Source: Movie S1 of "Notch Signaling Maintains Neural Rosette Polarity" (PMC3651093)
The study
The authors use CSL mutant mouse embryos and mouse embryonic stem (ES) cells differentiating into neural cells to ask how Notch signalling relates to apical/basal polarity and neuronal differentiation. In culture, ES cells grown as monolayers in N2B27 medium form neural rosettes: neural progenitors arranged radially around a central lumen, with neurons towards the periphery.

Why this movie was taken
It follows a living culture under acute Notch inhibition. The cells are CSL+/- ES cells (the control genotype) treated with DAPT, a γ-secretase inhibitor that blocks Notch receptor cleavage, added on day 6 of differentiation according to the caption (the main text says day 7). Movie S2 is the untreated control. Single panel, greyscale transmitted light, no fluorescent marker apparent. 10× objective, 37 °C, one image every 20 min, overnight; the file repeats frames (about 108 distinct), and no clock or scale bar is seen. The exact start relative to DAPT addition is not stated.

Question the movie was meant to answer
What happens, if anything, to the arrangement of cells and existing rosettes during DAPT treatment, and when?

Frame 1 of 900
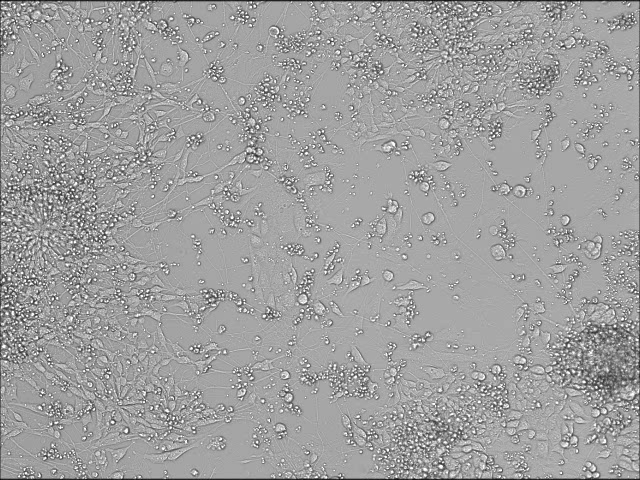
Mouse ES cells here have become a mixed neural culture in which progenitors are organised much like a small neural tube. In a rosette, progenitors stand radially with their apical ends joined by adherens junctions around a lumen, and in other ES-cell rosettes they divide near that apical surface while newborn neurons lose contact with it and move outward (PMC2709448). Notch supports this state: ligand on a neighbour triggers γ-secretase to release the receptor's intracellular domain, which acts with CSL to switch on Hes genes and hold back neuronal differentiation. DAPT blocks that cleavage, so the test is whether progenitors with one working CSL copy can keep their arrangement once the signal stops.

For now the tissue has at least three radial centres. In the largest colony, elongated cells converge on a common centre, a smaller, looser group nearby does the same, and a small rosette lies within the upper colony. Spindle-shaped cells spread from the margins, and long, thin processes, probably neurites, cross the sparse ground between colonies, so some neuronal differentiation has likely already begun. The dense mound on the opposite side is too thick to show whether it contains a rosette. Abundant small, refractile spheres are probably dying cells and fragments, common in N2B27 monolayers; a single frame cannot tie them to DAPT or show whether the drug has begun to act.

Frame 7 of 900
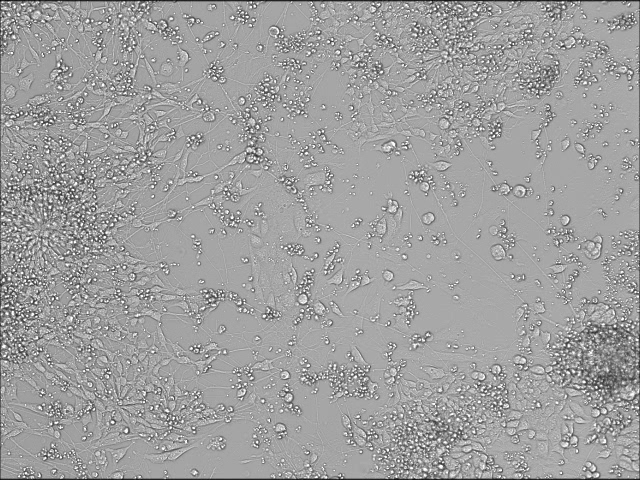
The culture shows no visible change: the radial progenitors in the largest colony, the spindle-shaped cells at its margin, the neurites and even the loose refractile spheres keep the same positions and shapes. This says nothing about how the cells respond to DAPT, because the file holds each 20-minute image for about fifteen frames and this is still the first exposure, with no biological time between the two.

The unchanged rosette is therefore not yet evidence that its apical junctions withstand loss of Notch cleavage, and it remains only the starting state. Any effect on tissue shape would probably need longer in any case, because after γ-secretase is blocked the existing Notch intracellular domain and Hes products must first decay, and progenitors must then switch on neuronal genes and release their apical attachments. In chick neural tube, a Hes5 reporter falls to background within about 6 hours of DAPT (PMC5945229).

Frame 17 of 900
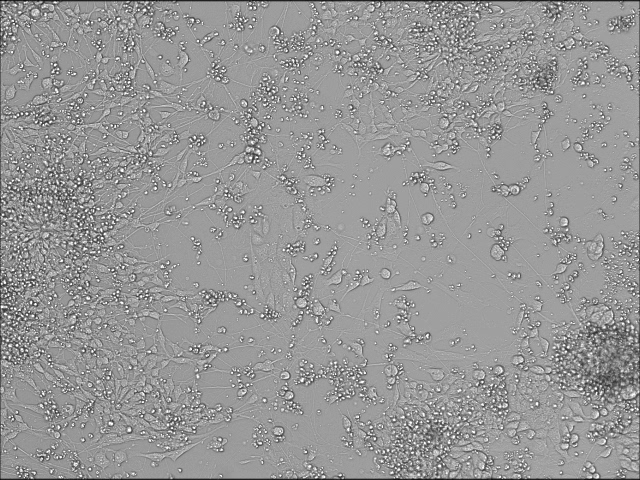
The cells between the colonies are now visibly moving while the large rosette keeps its basic arrangement. This interval is one real exposure, 20 minutes. Several isolated cells shorten, broaden or shift their processes while the long neurites near them stay in place, as expected when actin and adhesions at cell margins turn over faster than established neurites. One cell above the lower colony has become rounder, with a faint line across it. It could be dividing, but overlapping cells would look the same. The refractile spheres shuffle and their clusters loosen, probably because many are only weakly attached and are carried by cells or medium.

In the largest colony, elongated cells still converge on the same centre, though the spheres over them hide some of the pattern. The progenitors have therefore not dispersed, but whether their apical junctions are intact cannot be seen. The movement is ordinary for a living culture and need not reflect Notch loss.

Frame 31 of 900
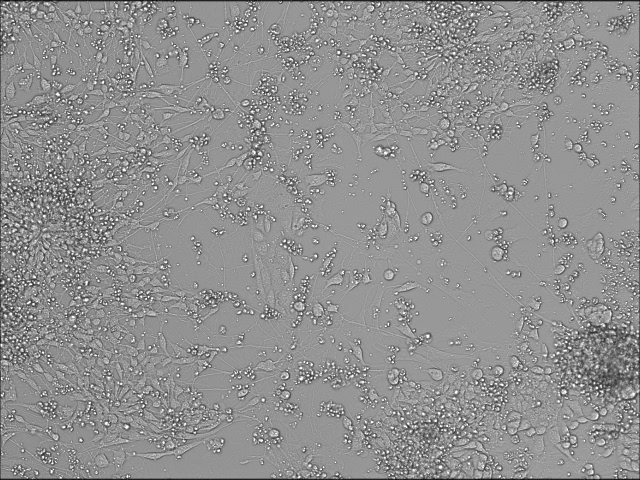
The progenitors still hold their radial order, while single cells on the open ground keep remodelling their shape. In the largest colony, elongated cells point to the same centre and the looser group below remains recognisable, so another 20 minutes has brought no visible dispersal. That fits the expected lag after γ-secretase block, but would look the same if DAPT had no effect.

Between the colonies, one cell draws out into a clearer spindle, while another, at the edge of the lower colony, pulls in its ends and becomes teardrop-shaped. Such opposite changes in neighbours suggest local cycles of actin protrusion and adhesion release rather than a shared response to lost Notch signalling. The rounded cell suspected of dividing is now narrower and looks two-lobed, which slightly favours division, though two separate daughters are not visible. Nearby clusters of refractile spheres break up and regroup, as weakly attached dying cells would, while the long neurites stay anchored.

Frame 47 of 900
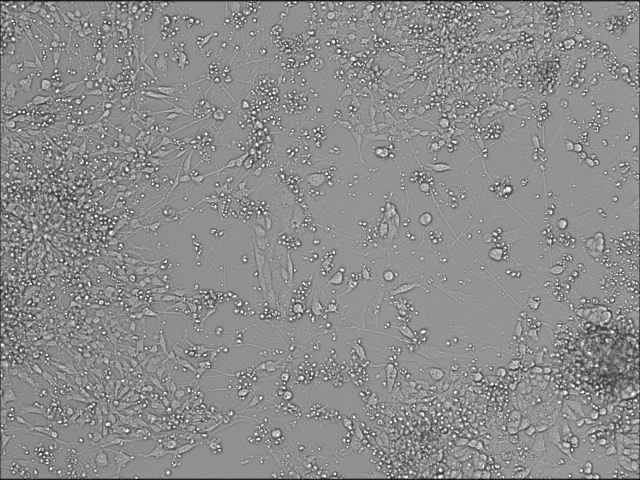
The progenitors keep their rosette order through another 20 minutes, and nothing yet suggests that they are releasing their apical ends. Elongated cells in the largest colony still point to one centre, and the looser group below it remains radial. The pattern reads a little more clearly than before, but shifting spheres or a small focus change could explain that, so it need not mean tighter packing. Persistence is what intact adherens junctions would give, though the junctions themselves are not visible.

Remodelling remains local. Near the dense mound, one compact cell lengthens into a spindle, a rounded cell nearby becomes more angular, and a small cell beside a neurite shows clearer processes. These cells are probably renewing adhesion and protrusions, but shape alone cannot identify them as new neurons. No clearly separated daughter pair has appeared among the rounded cells on open ground, so the suspected division remains unconfirmed. The long neurites largely hold their paths.

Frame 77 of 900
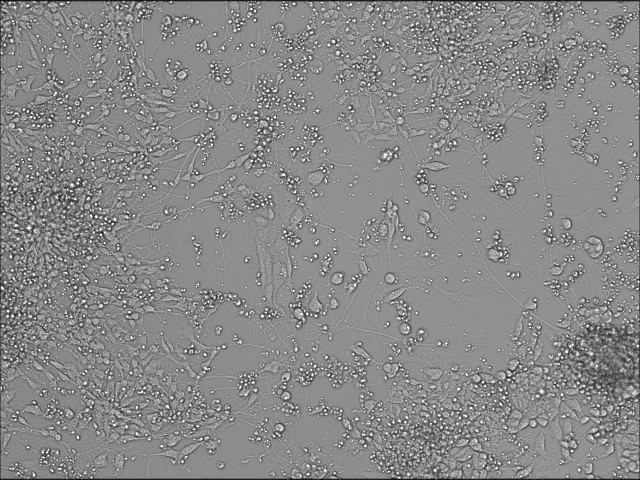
The rosettes still hold together over another 40 minutes, while several cells outside them round up. In the largest colony, progenitors keep pointing to the same centre, and the looser group below remains radial. Their apical attachments therefore have not failed on a scale that disrupts the tissue, although focus changes during the interval rule out judging subtle loosening.

On open ground, an angular cell becomes a smooth sphere, another round cell appears where a spindle lay, and a large lobed body above the dense mound becomes round, with inner compartments that suggest a small cell cluster. Rounding means single cells reduced adhesion and raised cortical tension, as they do before mitosis, but detachment or early death would look similar, and no daughters can be followed. Meanwhile, a cell at the margin of the upper colony withdraws its long process, and neighbours there spread along the edge. Established neurites largely keep their paths, so this remains cell-by-cell remodelling without a clear DAPT response.

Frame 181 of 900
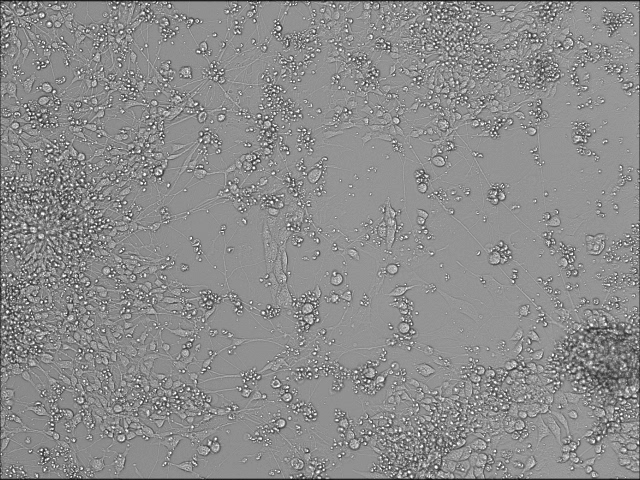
Over 2 hours 20 minutes, the main rosette keeps its radial progenitors, while the looser group below loses much of its own. Elongated cells in the largest colony still surround a clear centre, so their apical attachments probably remain strong enough to hold the tissue together. In the looser group, long cells that met in a sharp star at the start are shorter and rounder by the end, and the radial order is hard to follow. This could be early loosening, but similar shortening elsewhere suggests a wider change in adhesion or tension that cannot yet be attributed to DAPT.

Beside the dense mound, spindle-shaped cells progressively shorten and become compact, and cells at the adjoining colony margin bunch together. Two single round cells on the open ground stay round throughout, too long for ordinary mitosis, so weak adhesion or early death is now likelier for them. The large cluster with inner lines becomes lobed again, probably as its cells shift against each other. Several long neurites remain anchored.

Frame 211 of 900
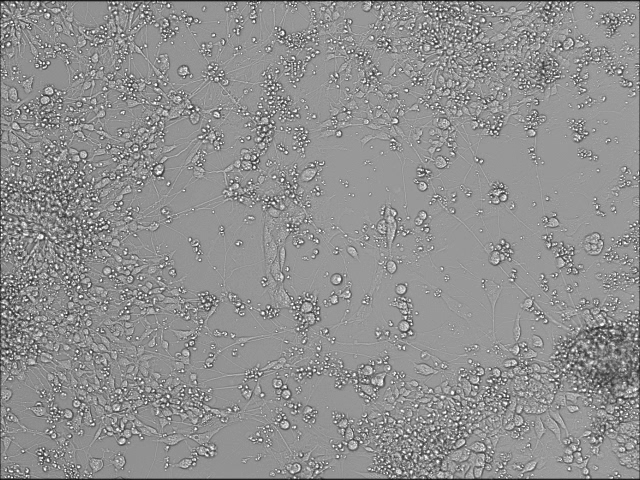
The main rosette keeps its radial progenitors over 40 minutes, so its apical attachments still withstand whatever Notch loss has occurred. Outside it, cells change shape in opposite directions. Beside the dense mound, a short, angular cell draws out into a slender spindle while its neighbour stays compact, and a thin, branched cell with a long process becomes visible nearby. That cell could be an early neuron, but a focus change may have helped reveal it, so its process cannot be assumed to have just grown.

On open ground, another spindle retracts its ends and rounds up within 20 minutes, and no daughters follow yet. This new elongation beside rounding weakens my earlier suggestion of a wider change in tension and again favours local adhesion and cytoskeletal turnover. The lobed cluster becomes smooth and round again, so its lobing was reversible, probably through shifting tension and adhesion between its cells. Long neurites keep their paths, and no clear DAPT response has emerged.

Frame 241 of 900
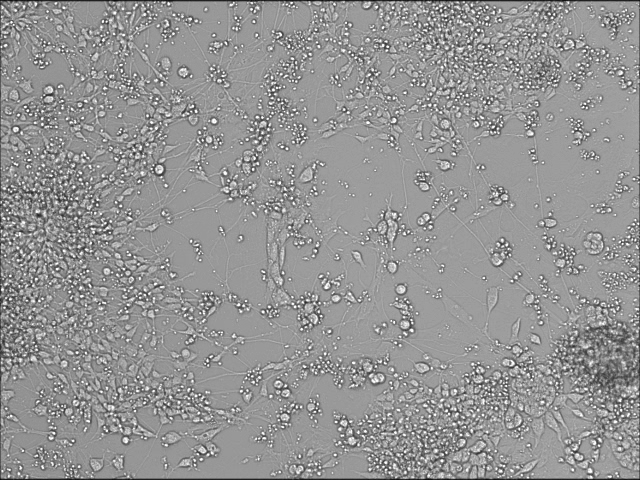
Cells outside the rosettes are now probably both dividing and dying, while the main rosette keeps its radial progenitors over another 40 minutes. Near the edge of the lower central colony, an angular cell rounds up within 20 minutes, and 20 minutes later two round cells sit side by side in its place. That sequence and speed fit mitosis, making this the best candidate division so far, although its spindle and chromosomes are not visible.

On the open ground, a smooth round cell breaks into a knot of small refractile bodies, as expected of apoptotic blebbing. This supports the earlier idea that many of the loose spheres are remains of dead cells, but one death cannot be blamed on DAPT. Nearby, a small cell draws out a pointed tail, and the thin, branched cell near the dense mound gathers a plumper body while keeping its long process. The lobed cluster becomes lobed again, and most long neurites stay anchored.

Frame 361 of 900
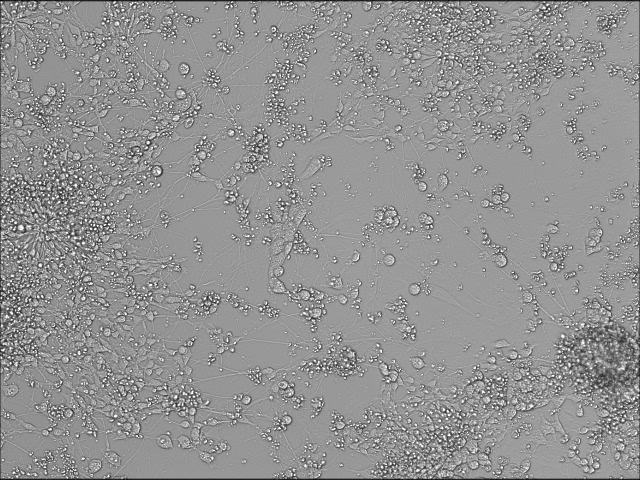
The main rosette holds its radial order through another 2 hours 40 minutes, so its progenitors probably still have working apical attachments. Long, tapered cells point more clearly to the centre from about 7 hours, and although focus helps, the pattern is as strong as at any time so far. A bright, round body near the centre could be a progenitor rounding for division at the apical side or a dying cell; one view cannot separate these. The upper colony's small rosette is also sharp, with tapered cells and rounded cells around its centre.

Outside the rosettes, cells keep changing their attachment. The pair from the suspected division becomes three-lobed and then breaks into refractile pieces within about 2 hours, so either the daughters died or the rounding was the start of apoptosis. Beside the dense mound, the slender, tailed cell loses its long process, shrinks and then leaves its place, so that process was not a stable neurite. On open ground, a spindle-shaped group compacts into a lobed ball, whereas the earlier lobed cluster gradually elongates and gains a pointed end, probably by strengthening adhesion to the dish. These opposite responses still show no common effect of DAPT.

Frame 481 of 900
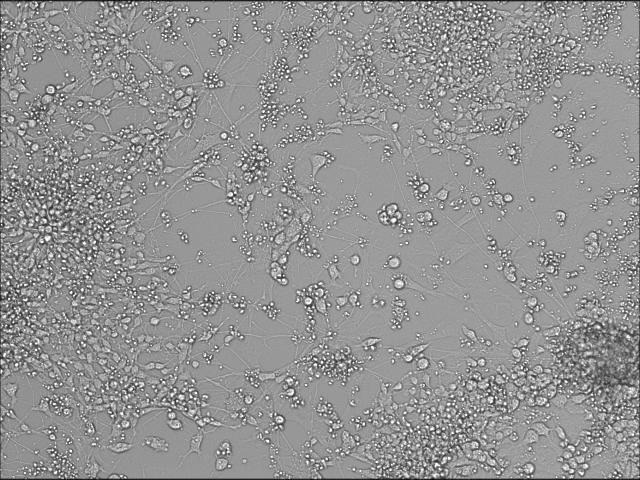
The main rosette still holds its radial order after another 2 hours 40 minutes, but its centre is changing. Long, tapered progenitors still fan toward a shared point at the end, so most probably keep some apical attachment. Rounded cells now collect there: one or two lie at the centre early in the interval, and several stand around it by the end, while smoother, thinner patches appear between the spokes on one side. In other ES-cell rosettes progenitors enter mitosis near the lumen (PMC2709448), so some of these cells could be dividing. Progenitors shortening as they lose their anchor, or dying, would look the same, and this is at most an early sign of loosening. The upper colony's small rosette loses clarity near the end.

Outside the rosettes, a smooth, tightly joined group between the lower colony and the dense mound opens into separately outlined round cells, so its cells are probably loosening contact with each other. Single cells stay mixed: beside the mound a small cell draws out into a spindle, and a thin, flat cell on open ground broadens. The compacted ball resolves into several rounded cells, consistent with cortical tension outweighing adhesion to the dish.

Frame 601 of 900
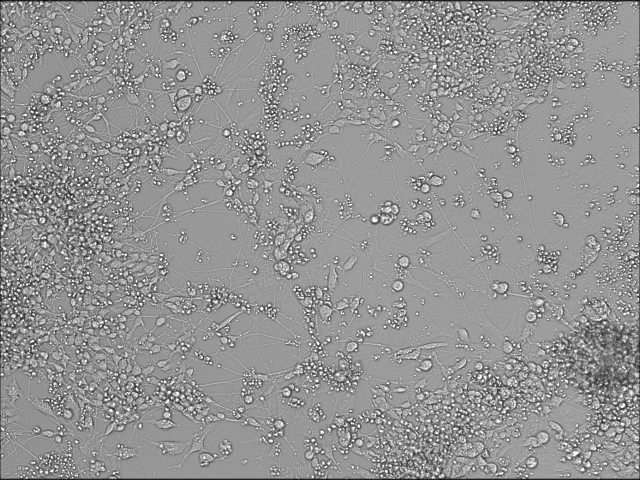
The main rosette comes apart during these 2 hours 40 minutes, which is the clearest change so far. A fan of thin, tapered cells still meets at the centre about an hour in, then thins, and by about 13 hours into the recording bare ground opens beside the former centre, with only rounded cells and a refractile clump left at the meeting point. Opening of the ground cannot be produced by defocus or by spheres lying on top, so cells have really left or shortened. Probably, progenitors released from Notch repression are differentiating and giving up their apical junctions, which would remove the anchor that aligns them. Death within the centre could also open a gap, and junctions and cell identity are unseen.

The neurites and many attached cells persist, so the culture is not simply detaching. Near the dense mound, a spindle lengthens markedly, and a round cell body on a neurite shifts sideways and shows a thicker process, perhaps because neurites are beginning to bundle there. Elsewhere, a flat cell contracts, and the compact ball loosens.

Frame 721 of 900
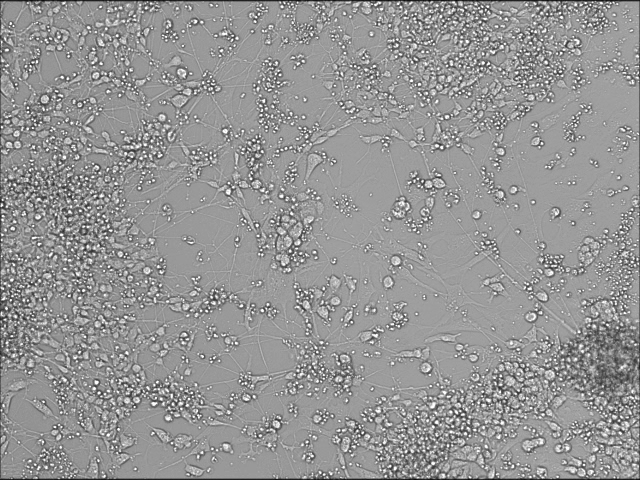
The former rosette centre is now an opening in the colony, crossed by thin processes. Early in these 2 hours 40 minutes, bare ground lies where progenitors had met, and fine, straight processes like neurites span it, running between the cells on either side. A few rounded cells sit among them. The gap persists, though the last view is too blurred to show its fibres. Progenitors that differentiate and release their apical ends would leave such a picture, with cells withdrawing outward and neurites remaining, but the processes could also have lain beneath the rosette from the start. Death and detachment of central cells would open the ground too.

Outside, the neurites are becoming better organised. Beside the dense mound, separate processes converge and then join into one thick, straight cable, while the cell body at their junction ends up flattened and branched beside it. This looks like fasciculation, in which adhesion zips neurites together and tension straightens them. A column of cells on open ground also bunches into large round cells. Neuronal contacts therefore persist while progenitor order is lost, which fits differentiation but does not prove a DAPT effect.

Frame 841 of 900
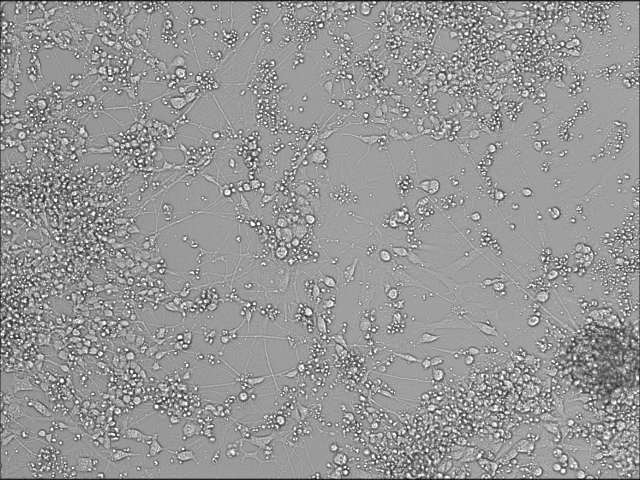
The main rosette does not re-form over another 2 hours 40 minutes, so its loss of order looks lasting rather than a passing change of shape. Its former centre remains partly bare, and flat, branched cells and thin processes now make an irregular mesh across it, with scattered round cells. No shared centre returns, so cells that stay there have attached to the dish and to processes rather than to a common apical point. Around the gap, and along the upper and lower colonies, refractile spheres stay dense, so death probably continues.

The neurites survive. The cable at the dense mound keeps its path, but separate strands are visible near the mound partway through and it looks thinner by the end. My earlier "one thick cable" was therefore too strong: bundling is probably partial or reversible, though focus affects apparent thickness.

Attached cells remain active. Between the colonies, a broad, triangular cell pulls in its edges and rounds up. Near the lower colony, a spindle lengthens and then shortens, while a neighbour elongates and moves away from the margin, consistent with migration by a cell freed from the colony. Its shape cannot show whether it is a neuron, and none of this isolates DAPT's effect.

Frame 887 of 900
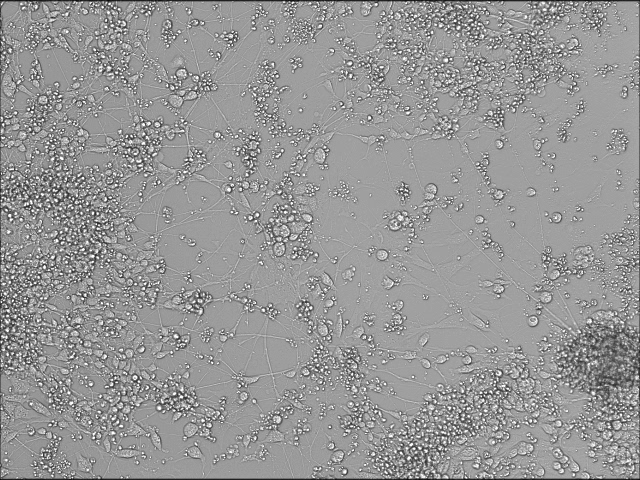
The progenitors do not rebuild the main rosette over the last hour: patches of bare ground, thin processes and scattered rounded cells occupy its former centre, bordered by dense refractile bodies. Radial order was clear for roughly the first 11 hours of recording, failed over about the next two to three, and left an open centre for the remaining six. Such a delay fits Notch targets decaying before progenitors differentiate and give up apical attachments, but junctions and cell identity are unseen and the time of drug addition is not known, so the cause stays unproven from this culture alone.

Attached cells keep adjusting their grip. Near the lower colony, a teardrop-shaped cell draws in its point, rounds up and then becomes oval, while neighbours round or flatten independently. No separating daughters follow, so changing adhesion and cortical tension explain this better than division. At the dense mound, the cable persists as distinct strands, supporting partial bundling. Neurites thus outlast the rosette's visible order, which argues against wholesale detachment.

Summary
In neural rosettes, progenitors stand radially with apical ends joined around a lumen. Notch, through γ-secretase and CSL, keeps them undifferentiated, and DAPT blocks that step. The movie holds 60 distinct images at 20-minute spacing, so it lasts about 19.7 hours, matching "overnight"; times run from the first image, not from DAPT addition.

At the start, the largest colony held a clear rosette, with two smaller radial groups and neurites across open ground. The looser group below lost its star shape by about 4 hours. The main rosette stayed radial for about 11 hours and looked clearest at 7 to 10 hours, while rounded cells gathered at its centre from about 8 to 9 hours. The small rosette in the upper colony blurred from about 10 hours. At about 13 hours bare ground opened beside the main rosette's centre, crossed soon after by neurite-like processes, and no radial order returned. Meanwhile, isolated cells spread, rounded and sometimes died. Several neurites persisted, and some near the dense mound partly bundled.

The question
The movie answers largely yes: existing rosettes do not collapse at once, but they do come apart. Progenitors in the largest colony still converge on one centre in frames 1, 211, 361 and 481. The fan thins through about frame 571, a gap is open by frame 601 and clear by frame 661, and it is still there at frame 887. In the untreated movie, also 60 images, the radial pattern becomes harder to read in the last third, so fading alone is not evidence. Its colonies nevertheless stay closed and packed to the end, with no opening at a rosette centre, so the opening is what separates the two. That supports a DAPT effect, with one culture each and a denser untreated field as limits. In other work on day-6 mouse ES rosettes, a different γ-secretase inhibitor lowered hes5 and produced massive neuronal differentiation by 48 hours (PMC2709448). Progenitors giving up apical attachments as they differentiate would fit, but death could contribute, and junctions, Notch activity and cell identity are unseen here. Locating the onset needs the addition time.

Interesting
The looser radial group loses its order some 7 to 9 hours before the main rosette. Smaller or less mature rosettes may have weaker apical junctions. Confidence is low, because crowding and focus differ and only three rosettes are seen. Imaging ZO-1 or N-cadherin reporters in rosettes of known size, with and without DAPT, would test this.

Neurites outlast rosette order and partly bundle near the dense mound. Contacts between neurons may be maintained independently of progenitor polarity, with adhesion and tension gathering processes. Persistence is fairly certain; bundling is moderately so. A live neuronal reporter, tubulin βIII staining, and blocking NCAM or L1 would test it.

The main rosette opens from its centre, after rounded cells gather there for several hours. The apical meeting point may be where tissue fails first, through lost junctions, blocked or abnormal apical division, or death. The opening is well supported; its cause is not. A live caspase reporter with labelled chromosomes and junctions, plus caspase inhibition, would show whether death accompanies or causes it.

